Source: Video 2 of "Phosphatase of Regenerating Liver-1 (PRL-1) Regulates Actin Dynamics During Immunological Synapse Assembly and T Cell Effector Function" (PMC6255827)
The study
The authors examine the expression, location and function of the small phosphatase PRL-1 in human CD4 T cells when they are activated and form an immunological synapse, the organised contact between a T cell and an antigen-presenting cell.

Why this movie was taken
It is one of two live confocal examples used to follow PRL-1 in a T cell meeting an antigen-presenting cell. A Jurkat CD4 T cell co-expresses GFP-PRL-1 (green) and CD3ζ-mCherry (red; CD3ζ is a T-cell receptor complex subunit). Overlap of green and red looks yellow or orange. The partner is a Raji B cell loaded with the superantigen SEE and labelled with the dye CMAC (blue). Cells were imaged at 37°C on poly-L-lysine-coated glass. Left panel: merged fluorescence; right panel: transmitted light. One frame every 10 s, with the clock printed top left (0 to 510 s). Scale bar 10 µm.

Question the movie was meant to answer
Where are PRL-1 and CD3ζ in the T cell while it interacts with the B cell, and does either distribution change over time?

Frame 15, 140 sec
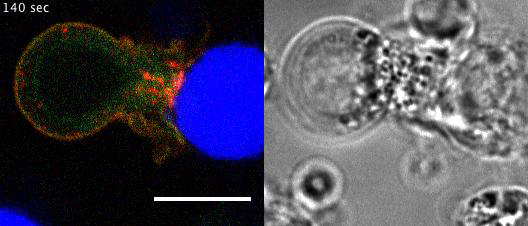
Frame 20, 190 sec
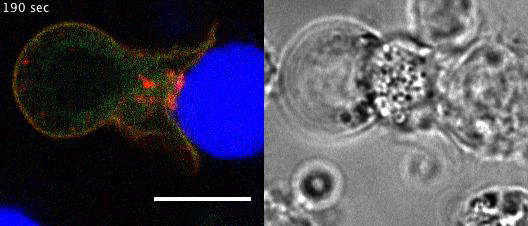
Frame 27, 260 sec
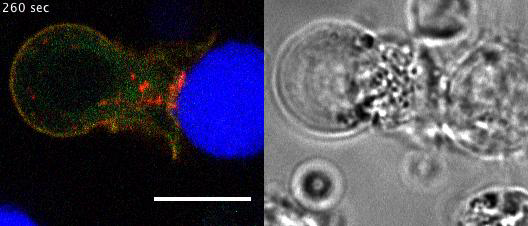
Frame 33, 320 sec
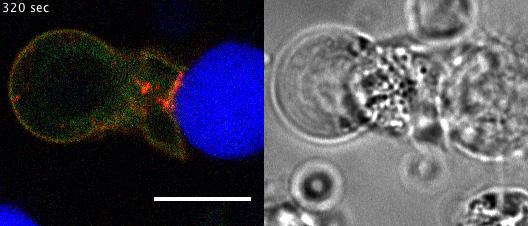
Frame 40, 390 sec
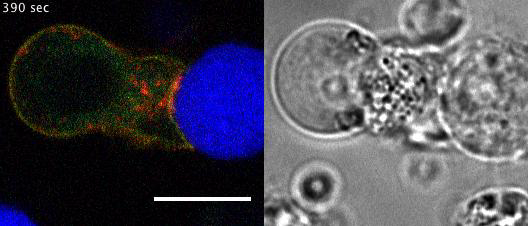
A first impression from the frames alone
PRL-1 leaves the neck and contact while CD3ζ stays, then returns only at the contact membrane. Seen: from about 180 s the dense PRL-1 signal in the neck thins and the contact signal falls toward the rear-membrane level (about 1.2 times at 200-260 s by the notes). CD3ζ holds its band and puncta. By 320 s PRL-1 is a thin line at the contact again, while the neck stays sparse. Known: PRL-1 associates with membranes through a farnesyl group and a basic tail. Inference: the contact has a PRL-1 binding or charge state that can switch off and on for a minute or two without the receptor leaving, perhaps local phosphoinositide depletion and recovery. Such a dip inside a stable synapse would be a phosphatase rhythm missed by fixed-cell scoring. Transmitted-light contrast also changes around this period, so axial movement is a real alternative.

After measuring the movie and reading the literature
Phosphatase thins behind and briefly at T-cell contact
In one T cell gripping a B cell, the phosphatase PRL-1 lost about half its signal from the area behind the contact and dimmed for about a minute at part of the contact itself; the receptor marker changed partly in step, and a single image plane cannot tell whether the protein left or the cell moved.

The tests that would decide the cause cannot be run here: the movie is one optical plane, with no neutral membrane marker and no lipid or charge probe. All that follows is one cell and one trough.

A Jurkat T cell already engaged with a superantigen-loaded B cell begins with a dense GFP-PRL-1 cloud in the neck between nucleus and contact, among bright CD3ζ vesicles. The first reader said PRL-1 leaves neck and contact while CD3ζ stays, then returns only at the contact.

The neck loss is real. Relative to rear membrane, neck PRL-1 falls from 1.4 to about 0.8, mostly between 140 and 260 s, and does not return. Rear-membrane PRL-1 hardly changes, so bleaching cannot explain it. The contact change is smaller: 1.71 times rear at 50-90 s, 1.28 at 200-230 s, then about 1.5. In the upper half of the contact the PRL-1 line merges into the neck and re-emerges.

That CD3ζ simply stays is only partly right. Neck CD3ζ falls about 40% in the same interval, and contact CD3ζ has its own minimum at 200-230 s, with the same overall rebound factor. Near-saturated early red hides part of its fall. Yet in the upper contact PRL-1 fell 33% and CD3ζ 8%, so some selectivity remains.

I favour, at about even odds, movement of the intracellular cloud plus changed contact geometry. PRL-1 gains lower in the neck and in the body, and the neck's granules reorganise. In Video 1 a comparable patch faded by 45% and was bright in the next recording with unchanged rear membrane, although that gap is of unknown length. Against this reading, the body gain covers only about 38% of the front loss, rear perinuclear signal does not clearly rise, the two colours correlate weakly frame to frame, and the CD3ζ band narrows steadily and does not dip and recover.

A charge switch remains possible. Polybasic proteins leave and rejoin the cytotoxic synapse (PMC6162341), PI(4,5)P2 is cleared in Jurkat synapses (PMC10480498), and PRL-1 exchanges within seconds (PMC7793866). The dip recurred in 0 of 4 other movies measured, none a fair test.

The paper plots a transient on scanning membranes and describes delivery from the pericentriolar pool; I found no mention of this neck loss or contact dip. Supplementary Fig. 4a, which shows two frames of this movie, could not be opened. The result is a modest lead.

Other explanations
1. Thinning of the neighbouring PRL-1 pool, about 25%. PRL-1 exchanges at the membrane with a FRAP half-time of 2 s (PMC7793866), so a thinner adjacent pool, plus less blur from it, would dim the contact. For: contact and neck correlate at 0.78 in frames 1-28. Against: only 0.44 afterwards, and the contact rebounds while the neck stays low.
2. Reversible switch of membrane charge or phosphoinositide at the contact, about 14%. For: PI(4,5)P2, PIP5K and the Kras+8 charge probe leave the cytotoxic synapse about 2 min after contact and recover; PI(4,5)P2 is cleared in Jurkat synapses; upper-half PRL-1 line contrast vanishes and returns, more than CD3ζ changes. Against: contact predates the movie, so timing cannot be aligned; CD3ζ shares the lower-half rebound; upper and lower halves differ in timing.
3. Delivery of the neck pool into the contact, the authors' model, about 8% as the main cause: the contact falls together with the neck, and gains far less afterwards than the neck lost.
4. Bleaching or display, about 3% for the neck: rear green is nearly flat.

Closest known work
Nearest: PMC6162341 (opened): phosphoinositides, the charge probe Kras+8 and PIP5K leave the synapse about 2 min after contact and recover. Same: dip and return of polybasic proteins at a synapse. Differs: cytotoxic T cells, 4D imaging, from first contact, no PRL-1. Left as new: only that PRL-1 dims and recovers at part of an established Jurkat-Raji contact, in one cell.
PMC10480498 (opened): PI(4,5)P2 cleared within 3-5 min in Jurkat synapses under control of INPP5E; no PRL-1 in the passages read.
PMC4448150 (opened): actin and PIP2 fall at the synapse, CD3ζ vesicles arrive with the centrosome at about 6 min, actin recovers; no PRL-1 in the passages read.
PMC7793866 (opened): GFP-PRL-1 in Jurkat, membrane replenished by fast cytosolic diffusion; no synapse dip in the passages read.
PMC7177812 (opened): GFP-PRL-3 with CD3ζ in the endosomal compartment at the synapse; no dip in the passages read.
PMC6255827 (source, opened): two-stage delivery.

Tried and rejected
Bleaching as the cause of the neck loss (rear green nearly flat). Repeated frames (none). Gross stage drift (no sign, though the bead is a weak gauge). Complete loss of contact PRL-1 (the mean ridge stays at or above about 1.2 times rear). A rhythm (one shallow trough only). TIRF movies as a repeat (no comparable dip, but different geometry). Not run or not possible: z-stack, neutral membrane marker, lipid or charge probe, side-on contact line in Video 1, Video 6, the picture of Supplementary Fig. 4a.

